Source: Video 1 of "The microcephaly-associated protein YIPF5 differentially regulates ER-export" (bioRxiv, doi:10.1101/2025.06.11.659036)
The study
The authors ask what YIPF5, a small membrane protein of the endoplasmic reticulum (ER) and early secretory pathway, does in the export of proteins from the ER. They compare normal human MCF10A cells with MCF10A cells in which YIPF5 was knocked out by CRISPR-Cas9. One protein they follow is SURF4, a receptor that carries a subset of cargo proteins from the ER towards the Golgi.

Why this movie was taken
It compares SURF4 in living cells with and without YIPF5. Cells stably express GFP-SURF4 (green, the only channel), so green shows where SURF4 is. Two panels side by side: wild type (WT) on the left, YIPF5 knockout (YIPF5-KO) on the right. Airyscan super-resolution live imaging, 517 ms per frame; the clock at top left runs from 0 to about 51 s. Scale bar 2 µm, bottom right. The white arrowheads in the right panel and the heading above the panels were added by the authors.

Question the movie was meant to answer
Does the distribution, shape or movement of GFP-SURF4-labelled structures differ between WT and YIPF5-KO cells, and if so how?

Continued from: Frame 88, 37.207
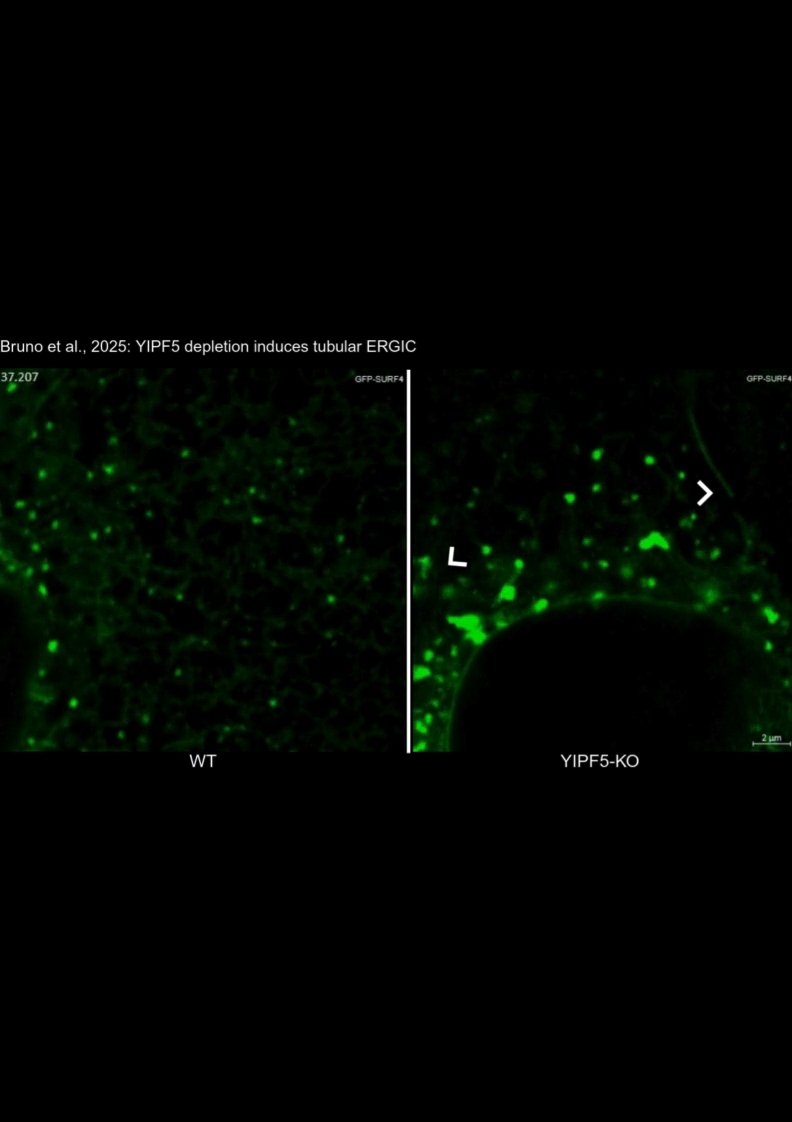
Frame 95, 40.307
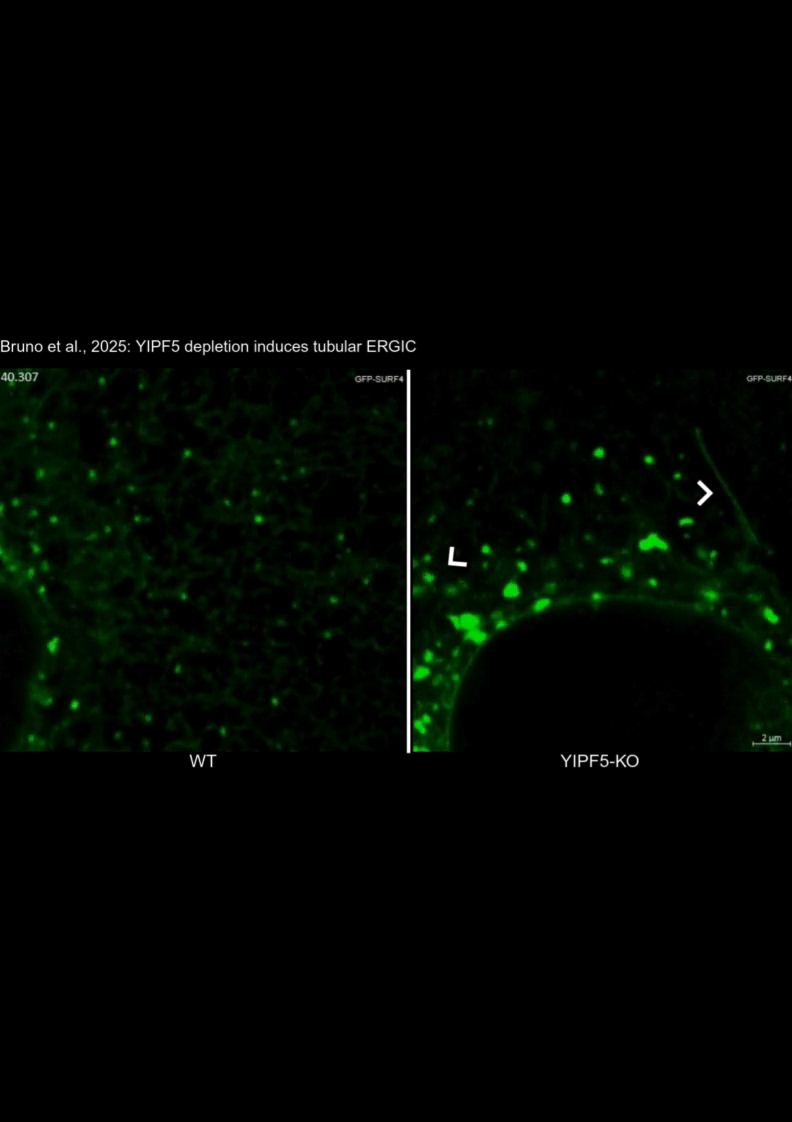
In the knockout cell, the long SURF4 tubule behaves as a carrier that moves as a unit. Its trailing end comes into view from about 38 s and follows the leading end toward the nuclear side, so the tubule was sliding in, not simply growing. Its leading part meets SURF4 membranes near the nucleus, including a short tubule pointing toward it, at about 38.2 s; from about 40.3 s a thread re-emerges on their far side in the same line. Both ends move at roughly 0.7-1 µm/s and about 7 µm of tubule stays intact. Gliding at this speed along one path fits motors acting along a microtubule. The free trailing end shows that the tubule is no longer tied to a peripheral source, although its separation was not seen and contact with membranes ahead of it cannot be excluded.

The tethered body loses its opposite tail and becomes pear-shaped toward its bud, while the strand grows fainter without a clear break, so tension may be easing. The waisted body's outer tip develops a cleft near 39.8 s but does not clearly separate.

In the WT cell, puncta remain mostly local, with no such carrier.

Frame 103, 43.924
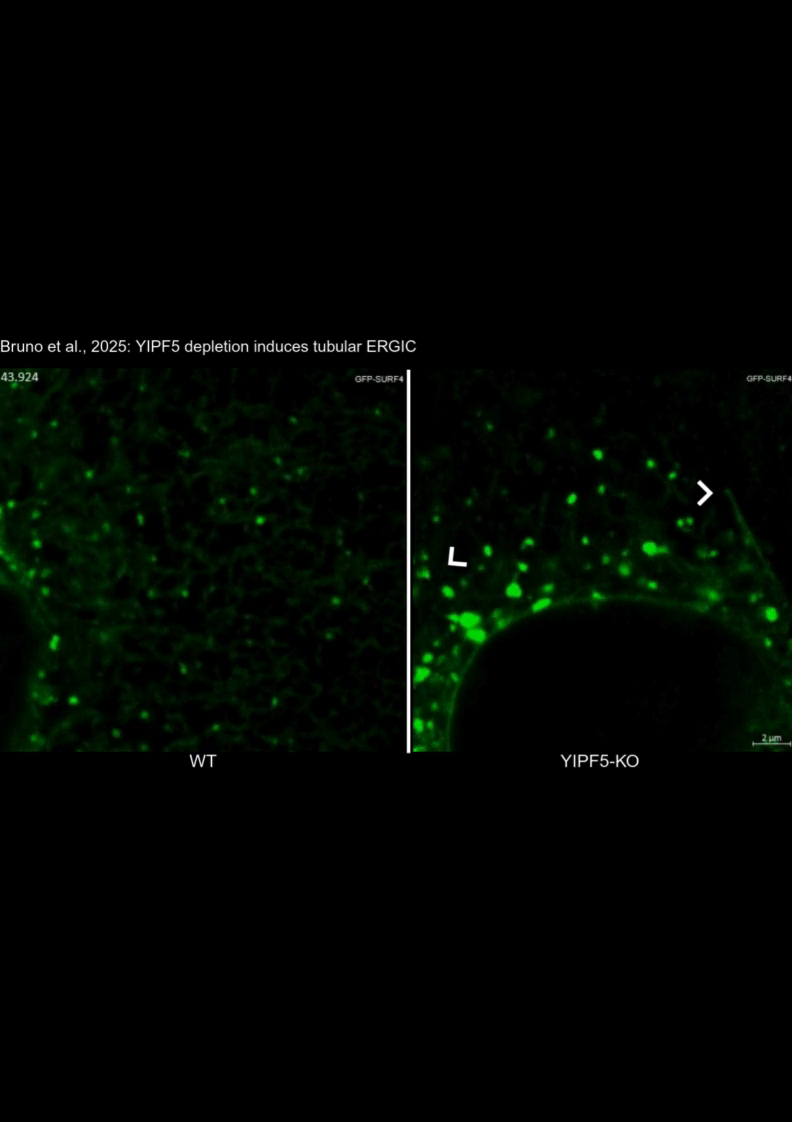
In the knockout cell, the long SURF4 tubule continues as a carrier gliding inward. Its trailing end travels about 3.6 µm in 3.6 s, passing the right arrowhead, while its leading part runs straight past the perinuclear membranes toward the edge of the field. At least 5 µm remains visible, with no break, branching or recoil. Sustained travel at about 1 µm/s strengthens the case for motor transport along a microtubule; its destination and any fusion lie outside what can be seen.

The large lobed body holds its shape until about 42.4 s, then within a second or so draws in to a compact body with a short, dimmer extension. It loses about 30% of its signal over the interval, so this is not just rounding at constant content: membrane is leaving it or part of it is moving out of the plane. No departing piece is clear. The round body below the left arrowhead sharpens again by 43.4 s where it had blurred, which shows that whole bodies do move in and out of focus here. The tethered body's strand stays above background throughout, so the link persists. The waisted body's outer tip looks more fragmented, but its main lobes stay together.

In the WT cell, puncta still make mostly small, local shifts over the ER, without such a carrier.

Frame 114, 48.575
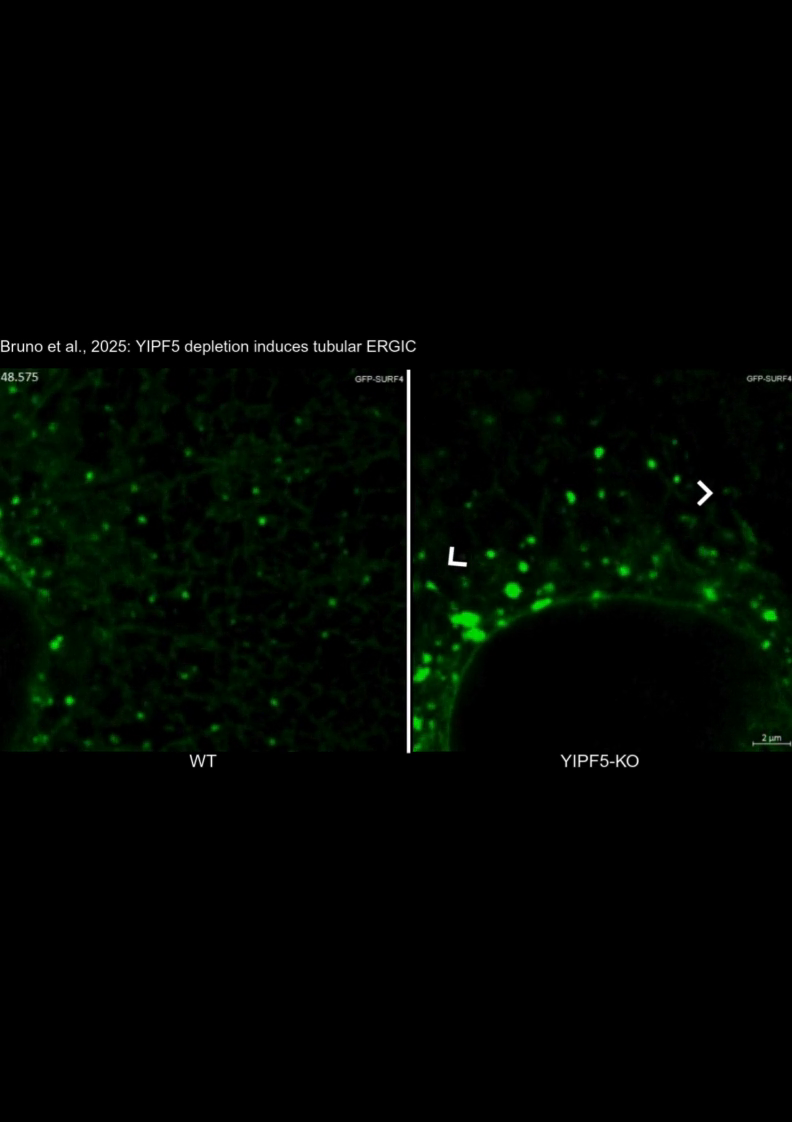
In the knockout cell, three SURF4 structures come apart or out of view. The lobed body sends out short prongs by 44.4 s, narrows into an upright strip by 45.5 s, then dims to faint puncta and haze by 47.5 s. It loses about three quarters of its signal in this interval, and the few micrometres around it do not gain what it loses. That argues against simple spreading into neighbouring compartments and favours movement out of the focal plane, or dispersal into carriers too fine or deep to register.

The gliding carrier's trailing end stalls beside the right arrowhead from about 44 s. Within half a second, by 45.0 s, everything ahead of its last 3 µm is gone, through breakage, recoil or loss of focus. The stalled remnant then thins, and at 48.1-48.6 s a gap opens near its trailing end, leaving a separate punctum, as expected of a tubule dividing. The tethered body's strand is clear until about 45 s but falls to background by 47 s as the body rounds up, while its bud stays 1.3-1.4 µm away; scission fits, or thinning beyond detection. An outer knob on the waisted body stands almost clear at 48.1 s, then presses back against it by 48.6 s.

In the WT cell, puncta stay local. Straight threads in the outer ER resemble those present since the start and do not travel, so they are probably aligned ER.

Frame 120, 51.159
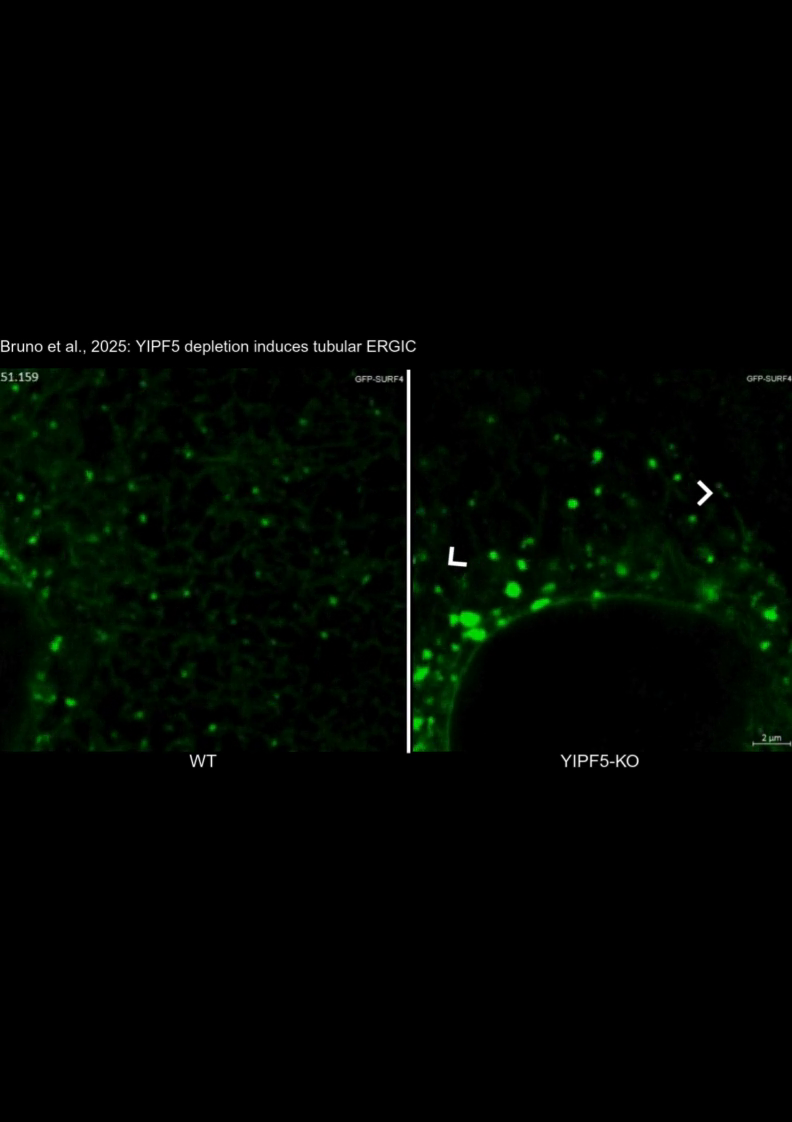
In the knockout cell, SURF4 membrane makes one more short run along the carrier's path. At 49.1 s a thin element a little over 1 µm long leaves the inner end of the stalled tubule and slides on toward the perinuclear side at about 1.5-2 µm/s for a second. It then slows and by 51.2 s has a compact bulb with a short tail. This fits a fragment pulled by motors along the same track; a new tubule drawn from membranes there would look similar. The rest of the stalled tubule stays behind, still separate from the punctum that marks its old trailing end.

The tethered body stays round, with no strand to its bud, so the link does not re-form. The waisted body by the nucleus again extends a distinct knob at its outer end from about 50.6 s, joined by a narrow bridge. Because such a knob has stood apart and closed up before, repeated docking is as likely as budding.

In the WT cell, faint straight threads stay in place and do not glide, which favours aligned ER over carriers. Puncta remain local. Swollen reservoirs and mobile long tubules therefore distinguish this knockout cell, consistent with altered ERGIC shape and dynamics without YIPF5, though one cell of each kind cannot establish the mechanism.

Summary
SURF4 is known from other work to carry cargo out of the ER through COPII-marked exit sites and to return in COPI carriers, so its location reports the balance of export and retrieval. In the WT cell, SURF4 stays spread through a remodelling ER network with small, mostly local puncta throughout.

In the YIPF5-KO cell, SURF4 instead fills swollen bodies near the nucleus, up to about 2 µm² in area, over an ER about a third as bright. Thin tubules come and go within seconds (0-6 s, 19.1-22.7 s). Large bodies deform as if under tension, and one keeps a tethered bud until about 46 s: its neck stretches into a strand near 37 s and is lost by 47 s. A tubule enters from the outer cytoplasm at 29.5 s, pauses, and from about 33 s glides toward the nuclear side at about 0.9-1 µm/s with about 7 µm intact, probably by motors on a microtubule. It stalls near 44 s, loses its leading part by 45 s and divides near 48 s; a short element then runs on along its path (49-50 s). The large lobed body shrinks from about 42 s and disperses or leaves focus by 47.5 s.

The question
The movie answers partly. Distribution and shape differ clearly in these two cells: ER network plus small puncta in WT, enlarged perinuclear bodies with less ER signal in the knockout (0, 13.953, 27.905 and 51.159 s). Movement differs in rare events rather than in general. A typical tracked punctum shifts about 0.2 µm in 4.7 s in both cells, but only the knockout makes clear transient tubules and a long gliding carrier (29.5-45 s, clearest at 40.307 s). WT shows only slight elongation of a punctum and stationary threads that are probably ER.

There is one cell of each kind, no rescue and no ERGIC marker, so the heading's "tubular ERGIC" is plausible but not shown here. The paper's two companion movies of knockout cells, described as showing Sec24C where tubules arise and Rab1b along them, support it, but they include no WT cell. Compact swollen bodies look less prominent there, especially in the Rab1b movie, so the swelling may vary between cells. SURF4-marked tubular ERGIC also occurs in cells with YIPF5 [PMC13601593], so YIPF5 loss may expand a normal form. The swollen bodies could alternatively be ER whorls, which Yip1A (YIPF5) depletion causes in HeLa cells [PMC3544793]. Focus, display scaling, expression level and different cell regions could contribute to the contrast.

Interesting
1. The long tubule moved as a unit, with its trailing end following its leading end at about 1 µm/s, roughly twice the 0.5 µm/s reported for ER sliding [PMC7390636]. It may be a detached carrier rather than a tethered extension. I am fairly confident of the gliding, less so of detachment, because its leading end passed through other SURF4 membranes and out of view. Volumetric imaging with labelled microtubules, ERGIC-53 and a SURF4 cargo, with and without dynein inhibition, would test its identity, motor and load.

2. The bud stayed linked to its body for about 46 s while the neck repeatedly thinned and stretched, then the link vanished as the body rounded up. Scission may be slow without YIPF5. Confidence is moderate for the link and its loss, and low for the cause. Photobleaching the bud would test continuity; correlative electron microscopy, COPI imaging and YIPF5 rescue would probe the cause and tell ERGIC from whorled ER.

3. A large body that had persisted for over 40 s was lost in about 6 s, and its surroundings did not gain its signal. Sudden release of stored membrane is possible, but another body blurred and later returned at the same place, so movement out of focus is at least as likely. Confidence is low. Fast volumetric imaging of total SURF4 signal, or photoactivating one body and following its membrane, would separate these.

